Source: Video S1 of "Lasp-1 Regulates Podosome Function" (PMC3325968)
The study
Podosomes are dynamic adhesion structures with an actin-rich core and a surrounding ring of other proteins; macrophages form them constitutively. The authors ask whether Lasp-1 is present at podosomes and what happens to them when it is knocked down by siRNA.

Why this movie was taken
To follow the podosome-covered area of single living cells over time. Three primary human macrophages are shown side by side: control siRNA (left), Lasp-1 siRNA Oligo A (middle) and Lasp-1 siRNA Oligo C (right). All express Lifeact-TagGFP2 (green), which highlights F-actin, including podosome cores. Confocal time lapse; the printed clock runs from 0 to about 29 min 50 s. The caption gives one image per 30 s, but the methods give 10 s for live macrophage imaging, so the interval is uncertain. Playback is 10 frames/s. Scale bars 10 µm. Panel labels are visible in the darkened last frame.

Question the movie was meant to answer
How does the area covered by podosomes behave over time in each cell, and does it differ between control and Lasp-1 siRNA cells?

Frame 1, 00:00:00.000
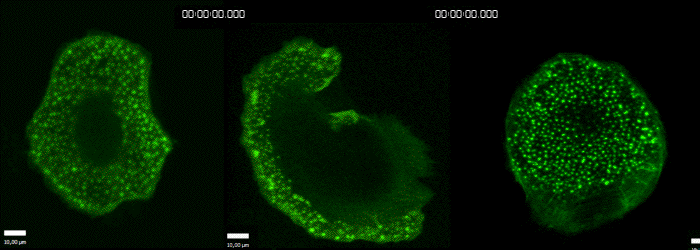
Each of these human macrophages grips the glass through podosomes: columns of Arp2/3-branched actin, each a core about half a micron to a micron wide, ringed by integrin-linked adaptor proteins such as vinculin and talin. Lifeact shows the F-actin cores as dots, but not the rings or Lasp-1 itself. In macrophages generally, a core lasts minutes, because polymerization is balanced by disassembly and actomyosin pulls on it through surrounding filaments. The covered area therefore reflects where the cell keeps replacing podosomes. Lasp-1 binds actin and ring partners such as zyxin, so the experiment asks whether losing it upsets that upkeep.

At time zero all three cells make distinct cores, so Lasp-1 siRNA has not abolished assembly, although residual protein cannot be excluded. The control cell carries podosomes almost to its edge, sparing a central oval, probably beneath the nucleus. The Oligo A cell confines them to a crescent along one margin, leaving its interior and ragged opposite side nearly bare; this could be a polarized, migrating cell or an already restricted field. The Oligo C cell is densely covered, with larger, brighter cores or clusters toward the periphery and a nearly podosome-free, fibre-containing lamella on one side. With one cell per condition, these starting differences cannot yet be attributed to knockdown.

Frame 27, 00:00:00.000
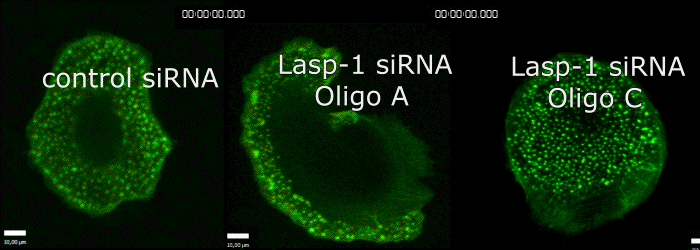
No biological time has passed: the clock still reads zero and the same cores sit in the same places in all three macrophages, as one image held while the labels appear. The stillness therefore says nothing about podosome stability or turnover.

The held image does add one detail about the Oligo A cell. Apart from its podosome crescent, this cell keeps a small F-actin-rich patch on the far side of the gap from the crescent's upper end, beside the nearly bare interior. Distinct cores are hard to make out there, so the patch could be a ruffle or fold of the cell edge, or a remnant of a wider podosome field. If it is a ruffle, it should change shape within minutes; if a remnant, it might shrink without being replaced.

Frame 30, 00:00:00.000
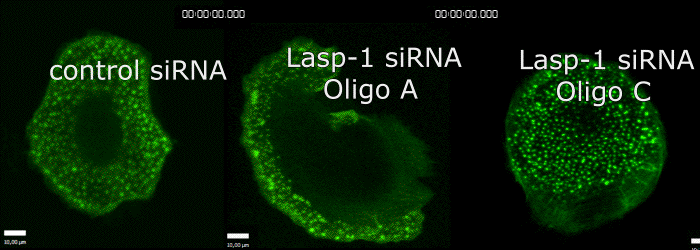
The three macrophages have not advanced in time: the clock still reads zero, and every podosome core and cell edge stays where it was, so this is still the same held image and says nothing about turnover or about knockdown.

The Oligo A cell does show a little more of its architecture. Its isolated F-actin patch runs into a thin strand that continues along the cell margin, toward the dim, tapered points of the ragged side. That places the patch at or near the cell's edge, which slightly favours a ruffle or fold over a remnant of an interior podosome field, although an edge remnant remains possible. The tapered points resemble the retracting rear of a migrating cell, with the podosome crescent probably at the front. If so, the ragged side should withdraw once the clock runs; if it stays put, the polarity reading weakens.

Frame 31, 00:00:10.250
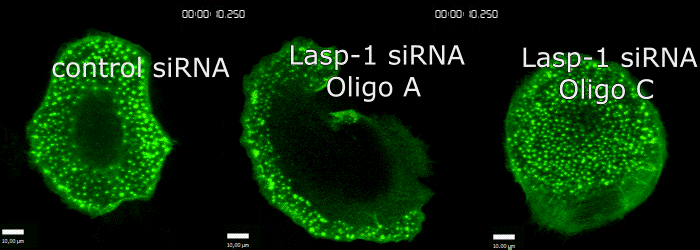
All three macrophages keep their podosome fields essentially unchanged over this first real step of about 10 s. In the Oligo C cell, individual cores and small clusters can be matched one to one, including those bordering the podosome-poor lamella, with no clear loss, fusion or splitting. Actin subunits probably turn over within these cores while each structure persists, as expected if podosomes live for minutes; Lasp-1 siRNA has not made them collapse within seconds.

Cores, lamellae and cytoplasm all look brighter in all three cells at once, so this is more likely a display or encoding change than new actin polymerization.

In the Oligo A cell, the F-actin patch and the ragged side hold their positions, but 10 s is too short to test the ruffle or retracting-rear readings. The clock step supports the 10 s interval given in the methods, fine enough to follow single podosomes from birth to loss.

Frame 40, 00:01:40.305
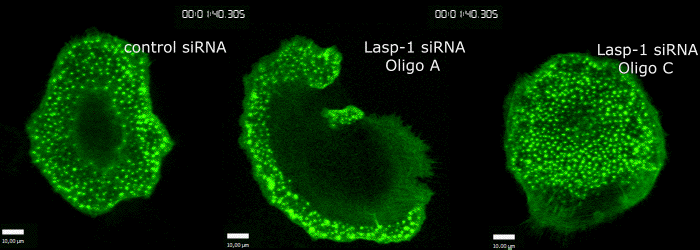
The Oligo A cell carries podosomes in its isolated edge patch: by 1 min 40 s the patch resolves into several distinct cores and lengthens by several micrometres along the margin. This favours a growing podosome cluster over the ruffle suggested earlier. The nearby lobe of the crescent keeps a smooth actin-rich rim along its lower edge, with cores reaching close behind it. The ragged side shows fine spikes but has not withdrawn, so a retracting rear remains unproven.

The Oligo C cell shows many more cores in a single 10 s step between 1 min and 1 min 10 s, as edge spikes sharpen with them. Cores appearing together over the whole cell point to a focal plane settling nearer the glass more than to a burst of assembly. Its upper centre still holds only small, faint cores, so this zone is genuinely podosome-poor. Part of the lamella dims.

The control cell keeps its broad field and core-poor centre. None of the cells has clearly lost podosome-covered area, so no knockdown-related shrinkage is evident yet.

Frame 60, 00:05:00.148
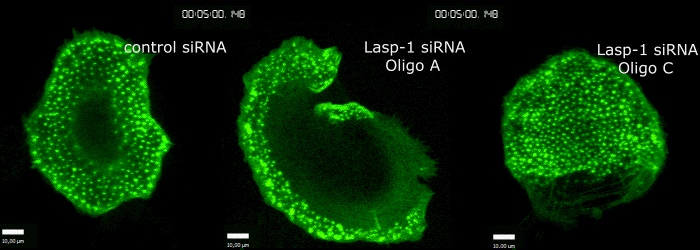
The Oligo C cell is clearing podosomes from the border with its lamella while keeping the rest of its field densely occupied. A central tongue of cores disappears first, then the border straightens over about 3 min, receding by about 10 µm in the middle and less at the sides. Disassembly without replacement probably explains this, although cores could also be pulled inward. The lamella dims and reveals long actin bundles, many roughly parallel to the border. Actomyosin tension along them could favour podosome loss, but myosin is not labelled and a thinner lamella would also make them clearer. Meanwhile the sparse upper centre fills with cores between about 2 min 40 s and 3 min 40 s, so the field is being redistributed rather than collapsing.

The Oligo A cell extends its edge cluster along the margin to nearly 30 µm, with a brighter actin rim. Its upper ragged shoulder draws in by only about 1 µm, weak support for the retracting-rear reading, and a few actin puncta appear at the ragged margin from about 3 min 40 s. The control cell keeps its field; its cores dim and recover together, more like focus or display than turnover.

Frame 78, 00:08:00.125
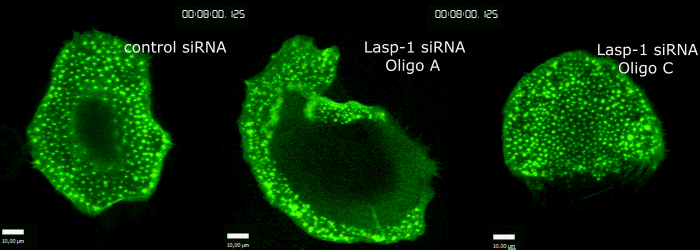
The Oligo A cell is narrowing the gap between its crescent and edge cluster, enlarging its podosome-covered area here. The cluster lengthens and thickens, with many small cores inside, and touches the upper lobe at one corner by about 7 min; at 8 min a dark notch still separates its smooth cap from the crescent. A smooth F-actin band also forms along the lobe's inner border and spreads down the crescent, edging into the bare interior. It is probably Arp2/3-driven protrusion preceding podosome assembly, although a membrane fold could look similar. Within the lobe, cores become sparser and fainter, so growth at the border accompanies local loss.

The Oligo C cell nearly loses its lamella from view, leaving thin streaks resembling retraction fibres; withdrawal is likely, though lifting out of focus is possible. Its podosome border stops receding, so the earlier clearance was not progressive collapse. Central cores now look smaller than peripheral ones.

The control cell maintains its field and core-free oval. Knockdown has therefore not produced a shared loss of coverage.

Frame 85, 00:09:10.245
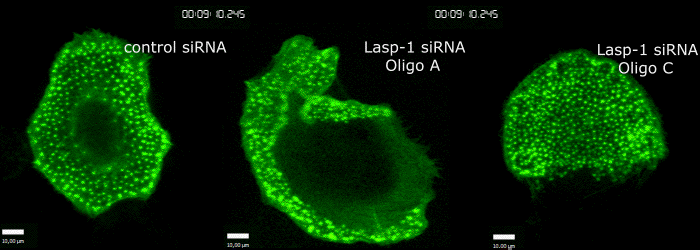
The control cell holds its podosome field nearly constant. Small cores and an F-actin streak become distinct along the lower border of its core-free oval, and an F-actin arc sharpens on one flank from about 8 min 50 s, but the oval changes size by no more than about a tenth. New assembly or inward movement of existing cores could explain these details, as could a small shift of the nucleus or focus. Cores in the upper interior become slightly fainter without becoming fewer.

The Oligo C cell arranges cores in a ring around a dim centre at one lower corner, resembling a small podosome rosette; its lamella remnants fade further, but the field holds.

The Oligo A cell keeps its enlarged edge cluster and inner actin band, with the dark notch still separating them in part. The ragged side has not clearly withdrawn. Neither knockdown cell shows net collapse.

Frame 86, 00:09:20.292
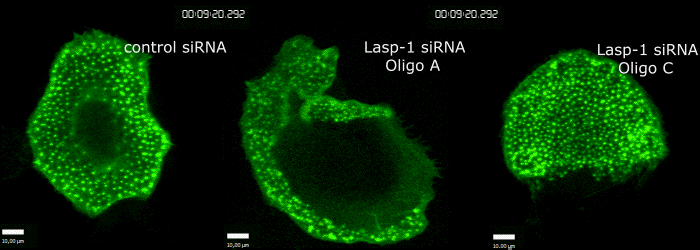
All three macrophages keep their podosome fields in place over these 10 s, so this step shows persistence rather than remodelling. The Oligo A cell looks dimmer, most clearly in its upper lobe and edge cluster, but cores and the diffuse F-actin between them fade together while the cell outline stays put. Many of the cores can still be matched to those 10 s earlier. Podosome disassembly should remove cores individually and leave the surrounding actin, so a small focus or display change is more likely. The sparser cores in the lobe do fit the local loss noted earlier, but this step cannot confirm it.

The Oligo A edge cluster still ends in a smooth actin-rich cap facing the dark notch, with small cores behind it, so the gap has not closed further. In the Oligo C cell, the corner ring keeps its shape, with a few cores inside it, so the rosette-like arrangement is more than a chance alignment in one image. The control cell keeps its field and core-free oval.

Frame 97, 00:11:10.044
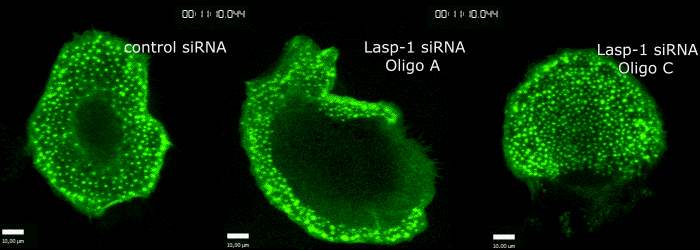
The Oligo A cell joins its edge cluster to the crescent. The two smooth F-actin margins facing the dark notch converge, and by about 10 min diffuse F-actin has replaced the notch. The margins then fade within the next minute, leaving only sparse cores, as if Arp2/3-driven protrusions met and dissolved their facing edges. Spreading of the adherent ventral membrane or an unfolding membrane could explain this. So far the join has gained actin continuity more than podosomes. Cores become distinct again in the upper lobe, supporting recovery from the earlier dimming, while the cluster builds a dense actin rim along its outer margin.

The Oligo C cell regains a faint lamella, with fibres below the podosome border and punctate actin farther out. My withdrawal reading is therefore weakened: re-extension or return to focus are both possible. Its central cores remain small and its peripheral cores large.

The control cell keeps its broad field and oval, with actin strengthening along a concave lower edge. Neither knockdown cell shows net collapse.

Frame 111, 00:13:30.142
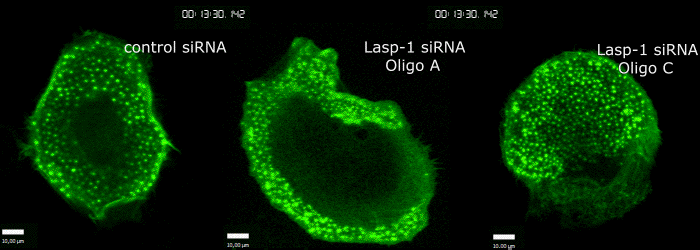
The control cell shows fewer podosomes from about 12 min 40 s, probably because the focal plane is lifting off the glass. Over the next 50 s cores beside and below the core-free oval fade most, while smooth F-actin lines sharpen along both flanks, edge spikes stand out and the concave flank straightens, as a slightly higher section through the cell would show. Actin could instead be shifting from podosomes to a contractile cortex; recovery of the cores in place would favour focus.

The Oligo A cell fills its new junction with cores and broadens the edge cluster, so podosome assembly now follows the actin bridge. A small round void appears beside it, probably a vacuole excluding Lifeact.

The Oligo C cell rebuilds its lamella as a fibrous meshwork spreading up one flank, where cores disappear, while a bare gap widens between the lamella and the field. Its detected covered area falls by about a fifth after 11 min. The local clearance is visible, but cores elsewhere also dim slightly, so focus may add to it; central cores stay smaller than peripheral ones. The Oligo A cell loses no coverage, so the knockdown cells still show no shared collapse.

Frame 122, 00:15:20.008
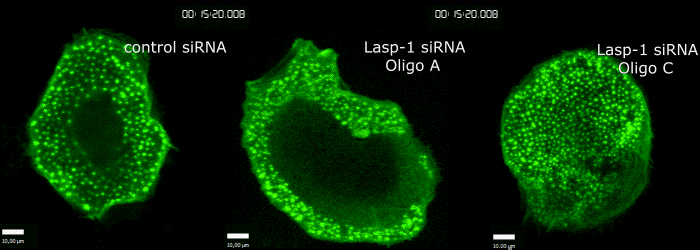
The Oligo C cell is repopulating its lamella with podosomes. A single 10 s step at 13 min 40 s sharpens cores and flank fibres across the whole cell, so part of the preceding drop was focus. From about 13 min 50 s the changes are local and gradual: the diffuse F-actin meshwork gathers into short arcs and patches, then into small puncta, and by 15 min 20 s into many distinct cores, fainter than the older ones. This order suggests local Arp2/3-driven assembly on newly adherent membrane, although cores may also spread in from the dense corner cluster, which loosens meanwhile. The bare gap shrinks from both sides. Cores on the opposite flank crowd into a bright cluster beside a still fibrous, core-free margin.

The control cell regains its full field within one 10 s step at 14 min 20 s, as the sharp flank lines fade. So many cores returning at once and in place shows refocusing, not a burst of assembly, and its coverage was maintained throughout.

The Oligo A cell closes its round void with F-actin and gains a few cores along the ragged margin, further weakening the retracting-rear reading. Knockdown has not prevented either cell from expanding its podosome area.

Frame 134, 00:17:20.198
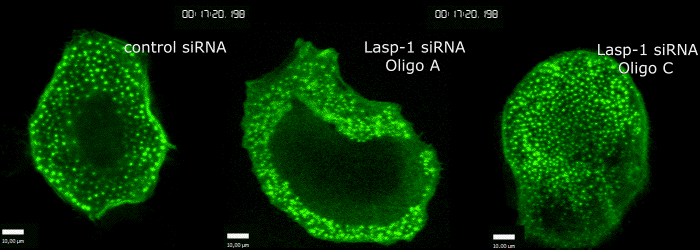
The Oligo C cell pushes its lamella outward by at least about 8 µm over these 2 min, probably by Arp2/3-driven protrusion, so that its front now reaches the edge of the recorded area; the cell also narrows to a neck on one flank. Podosomes do not fill the new territory. Many of the faint puncta nearest the advancing edge disappear, leaving a dim, core-poor patch, while cores farther back become more distinct and bridge much of the earlier gap. My repopulation reading therefore holds only behind the front. The crowded flank cluster loosens into separate cores, by dispersal or selective loss.

The Oligo A cell strings cores along its ragged margin, nearly closing a podosome belt around the bare interior. This further weakens the retracting-rear reading. A smooth F-actin border also advances into the interior from the upper lobe, while cores in the lobe and adjoining crescent become less distinct.

The control cell keeps its broad field, but its flank actin line sharpens as some cores fade, resembling the earlier focus drift. Neither knockdown cell shows net collapse.

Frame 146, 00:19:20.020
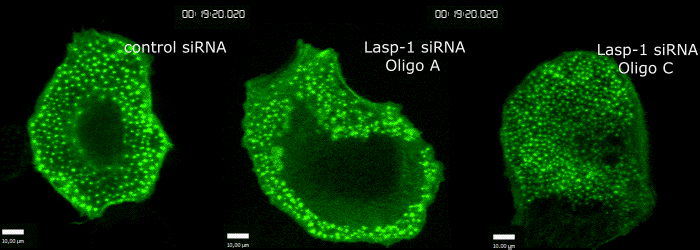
The Oligo C cell is clearing podosomes from its lamella a second time. The last faint cores near the front vanish, and by 19 min the field ends at a sharp, nearly straight border facing a fibrous, core-poor lamella. The far corner of this lamella still pushes outward, but its lower front lies outside the recorded area, so cores there cannot be judged. The repopulation was therefore transient in the visible lamella, as if the new cores were not replaced. A core-poor void inside the field also widens until about 19 min, then a few cores bridge it by 19 min 20 s, suggesting local turnover rather than a spreading collapse.

The Oligo A cell loses cores and its smooth inner actin band where the crescent meets the upper lobe, so the bare zone extends upward between them. Cores in the lobe become sparser but sharper, and an F-actin line forms along its concave outer edge, possibly a contractile arc.

The control cell regains cores throughout by 18 min as its flank line fades, supporting focus drift. Its coverage stays stable, while both knockdown cells rearrange theirs, but one cell per condition cannot establish a knockdown effect.

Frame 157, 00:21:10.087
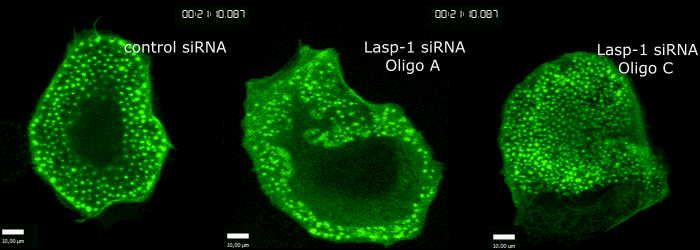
The Oligo C cell is mending the void inside its podosome field while drawing its lamella back. Small cores populate the void's margins from about 19 min 40 s, narrowing it to a slit and then nearly closing it by 21 min 10 s. New assembly probably contributes, though neighbours may also move in. This supports local turnover rather than spreading collapse. The lower front, which had run out of the recorded area, returns to view and retreats several micrometres behind a thin, straight F-actin line along part of its edge, perhaps a contractile margin; the lamella stays fibrous and core-poor. F-actin also concentrates at the flank neck beside the closing gap, perhaps as a contractile band or fold.

The Oligo A cell extends a scalloped tongue of F-actin and podosomes from the upper lobe toward the crescent, starting as rounded clusters by 20 min and partly recapturing the zone that had just gone bare. Meanwhile, cores thin along the opposite belt, again coupling gain with loss.

The control cell shows a wider, longer core-free oval, while most cores elsewhere stay sharp. Local loss or nuclear movement could explain this, but cores and cytoplasm also dim slightly, so part of it may be another slow focus drift. Fine spikes project from its upper edge, either filopodia or retraction fibres.

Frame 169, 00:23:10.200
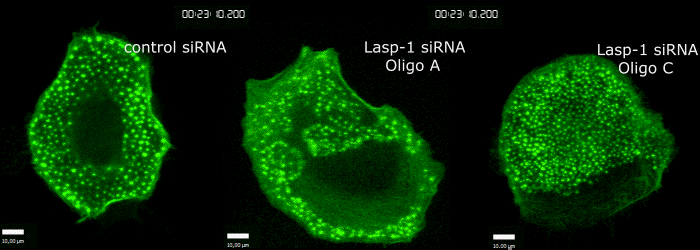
The Oligo C cell is spreading at its flank and completing the repair of its podosome field, while its lower lamella keeps retreating. The void stays closed and fills with cores, and a band of them extends along the field's lower border into the flank lobe. Above this band, the diffuse F-actin patch at the neck moves outward from about 22 min 30 s, and by 23 min 10 s the margin bulges and largely erases the indentation. This fits Arp2/3-driven protrusion better than my contractile-band suggestion, though an unfolding membrane remains possible. The lower front withdraws a few micrometres more, so gain on one side accompanies retreat on another, and the lamella stays core-poor.

The Oligo A cell consolidates its tongue: clusters and a brief loop fill into a compact podosome patch with a sharp edge by 22 min 30 s. In the crescent, an actin-rich arc curls into a ring around a few cores by 21 min 50 s, then fades, perhaps as a transient rosette-like assembly. The opposite margin bulges outward while its cores thin.

The control cell keeps its field and widened oval, with only modest changes in core brightness and cortical actin. Coverage persists in all three cells.

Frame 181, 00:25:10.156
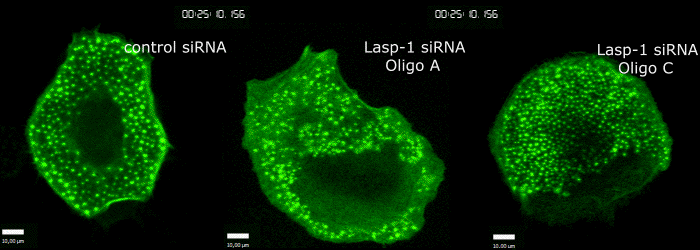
The Oligo C cell is opening a core-poor area in the middle of its podosome field. Its central cores get smaller and sparser from about 24 min, and many then vanish within the last 20 s, leaving a dim centre that nearly opens into the lamella across a thin row of surviving cores. Peripheral cores stay bright, so a uniform focus shift is unlikely. Rapid disassembly without replacement could explain this, but so could the central ventral membrane lifting off the glass; if it lifted, the cores could return together. Meanwhile the former neck rounds out and fills with cores, so flank gain accompanies central loss and supports the protrusion reading.

The Oligo A cell loosens its compact tongue, whose sharp outline breaks up by 25 min. Cores gather into a small ring at its outer end, and the lobe's concave F-actin line fades as cores there become distinct, consistent with relaxation of a contractile arc.

The control cell keeps its field and oval. Knockdown cells again rearrange more, without a shared collapse.

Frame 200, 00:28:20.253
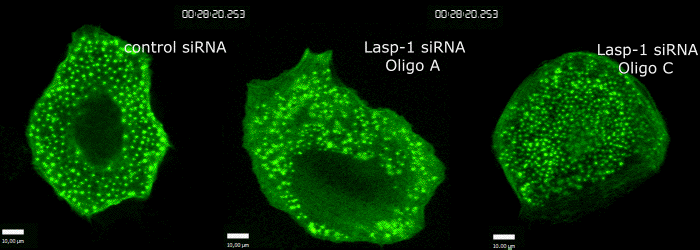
The Oligo C cell opens a void at its podosome field's centre, then heals it. By 25 min 40 s the void is sharp and dark, and by 26 min 10 s the thin row beside the lamella has thickened into a dense band and the gap has narrowed. Within about 40 s more, by 26 min 50 s, diffuse F-actin fills it; this patch thins as small cores slowly invade it, then partly brightens again by 28 min 20 s. Actin comes back before cores. The void had lost even the diffuse Lifeact background and was darker than the thin lamella, however, which cores simply disassembling would not explain. The ventral membrane may have lifted from the imaged plane and then spread again, with Arp2/3-driven actin preceding new podosomes. Edge spikes also vanish and cores fade along the outer margins, so a higher focal plane may contribute.

The Oligo A cell disperses its tongue and outer ring into scattered cores while its concave outer edge fills out, consistent with relaxing tension. Cores thin along the adjoining flank, then partly return as some edge into the bare interior.

The control cell recovers sharp cores around its oval in a single 10 s step at 28 min as flank F-actin lines fade, consistent with refocusing rather than assembly. Neither knockdown cell shows progressive collapse.

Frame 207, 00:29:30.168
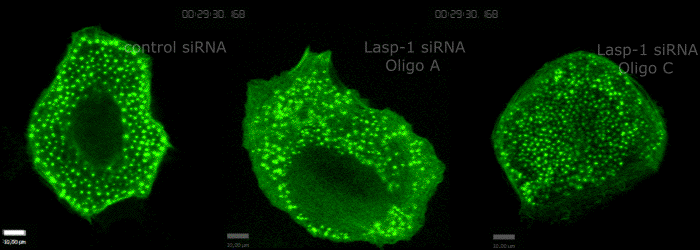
The Oligo C cell finishes rebuilding the centre of its podosome field. The diffuse F-actin patch persists until about 28 min 50 s, then clears over roughly 20 s and leaves many small, separate cores. Actin probably condensed into podosomes as the loose network disassembled, which supports local rebuilding. Cores also become distinct again along the flank while fine edge spikes reappear there, so refocusing probably helped and the earlier marginal fading was partly focal. The lamella remains core-poor.

The Oligo A cell thins its podosomes along the flank beside the bare interior, while the cluster at the lower end of that flank sharpens and extends slightly inward, again pairing loss with gain. The control cell keeps its field and core-free oval nearly unchanged.

As the recording ends, all three cells still maintain broad podosome coverage. The knockdown cells have repeatedly opened and refilled gaps while the control stayed steadier, suggesting less stable spatial upkeep rather than failed assembly, but one cell per condition cannot establish that Lasp-1 loss is the cause.

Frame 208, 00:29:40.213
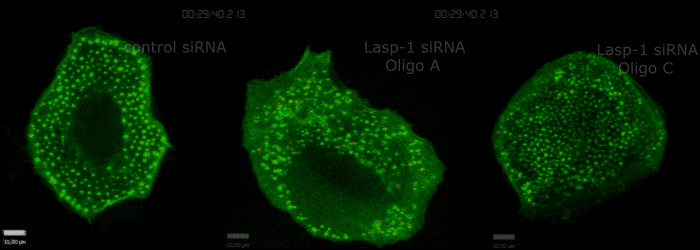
All three macrophages keep their podosome fields in place over this last 10 s, so this step shows persistence rather than turnover. In the Oligo A cell, most cores bordering the bare interior, down both flanks and in the lower cluster can be matched one to one, and the bare zone keeps its outline. The cores, the diffuse F-actin and even the scale bars dim together in all panels, so the movie is being faded at its end; this is not F-actin loss or disassembly.

The Oligo C cell still fills its rebuilt centre with small cores and keeps its lamella core-poor, and the control cell keeps its core-free oval. Actin probably continues to exchange within each persisting core. That all three fields hold over 10 s, knockdown or not, fits the slower rearrangements seen earlier, in which gaps mostly opened and refilled over tens of seconds to minutes.

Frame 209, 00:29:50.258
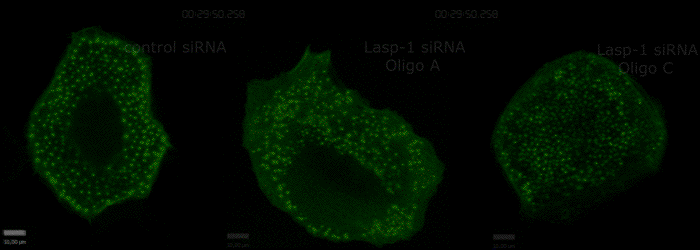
None of the three macrophages visibly remodels its podosome field in this final 10 s. In the Oligo A cell, the cores bordering the bare interior, along both flanks and in the lower cluster mostly keep their places, and the bare zone keeps its outline. The further dimming affects cores, cytoplasm and scale bars alike, so it is the movie's fade continuing and not actin loss. Small or faint cores can no longer be judged.

The control cell therefore ends with a broad field around its core-free oval, the Oligo A cell with podosomes around much of a still bare interior, and the Oligo C cell with a refilled centre beside a core-poor lamella. Over half an hour both knockdown cells kept assembling podosomes but renewed them faster: about half of the control's cores could be followed for 5 min, against about a third in Oligo C and a fifth in Oligo A. In other control-siRNA human macrophages, podosomes last about 10 min on average (PMC5802837), close to this control. Lasp-1 may help keep podosomes in place, perhaps through its ring partners, but that is a guess from one cell per condition; lifetimes and areas from many cells would be needed.

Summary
Macrophages grip the glass through podosomes, actin cores generally kept up by balanced polymerization and disassembly. Lifeact shows only F-actin, so covered area reports where cores are maintained or replaced.

The control cell kept a broad field around a core-free oval, probably beneath the nucleus, for nearly 30 min. Its apparent core losses (2–4, 13–14 and 26–28 min) ended in single 10 s steps, as refocusing would.

The Oligo A cell began with a podosome crescent and a small edge cluster. These joined by about 11 min and the junction filled with cores by 13 min 30 s. A near-complete belt formed by 17 min, and podosomes later advanced into the bare interior while thinning elsewhere.

The Oligo C cell cleared its lamella border by 5 min, repopulated the lamella by 15 min 20 s and cleared it again by 19 min. Its lamella advanced beyond the recorded area at 17 min and drew back from about 20 min. Voids within its field opened and refilled at 19–21 min and 25–29 min, so assembly continued after siRNA treatment.

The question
The movie answers this partly. By core detection, the control's covered area was about 2,200–2,300 µm² whenever best focused (10 and 28–29 min). Oligo A's rose from about 1,500 µm² (2–4 min) to 1,900 µm² (27–29 min). Oligo C's was about 3,000 µm² early, 3,200 µm² at 16–18 min and 2,700 µm² late, with a trough near 13 min that was partly focus. The larger difference is in location: podosome fields 10 min apart overlapped by about 88% in the control, 72% in Oligo C and 64% in Oligo A. The knockdown cells therefore moved their coverage more without losing it. Because there is one cell per condition, different starting shapes, unseen knockdown efficiency, focus drift and a lamella partly outside the recorded area, Lasp-1 loss cannot be established as the cause.

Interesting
1. Individual cores were less persistent in both knockdown cells. About 53% of control cores could be followed for 5 min, against 34% in Oligo C and 20% in Oligo A; the order held for bright cores alone. Control-siRNA macrophages elsewhere show mean lifetimes near 10 min (PMC5802837). The difference between these cells is clear; the link to Lasp-1 is a guess. Test: track cores in many cells and rescue with siRNA-resistant Lasp-1.

2. Diffuse F-actin preceded cores in refilled areas (Oligo C, 13 min 50 s–15 min 20 s and 26 min 50 s–29 min 10 s; Oligo A's junction, 10–13 min 30 s). An Arp2/3 network may condense into podosomes. Confidence is moderate: Oligo C's central void also lost diffuse Lifeact, so membrane lifting and respreading could contribute. Test: TIRF of Arp2/3, Lifeact and a membrane marker, with acute Arp2/3 inhibition.

3. Oligo C's podosomes repeatedly ended at a sharp border with a fibrous lamella (5 and 19–23 min). Contractile bundles may exclude podosomes, or podosome loss may permit bundles. The border is clear; the mechanism is a guess. Test: image myosin IIA with cores, and inhibit ROCK or myosin locally.

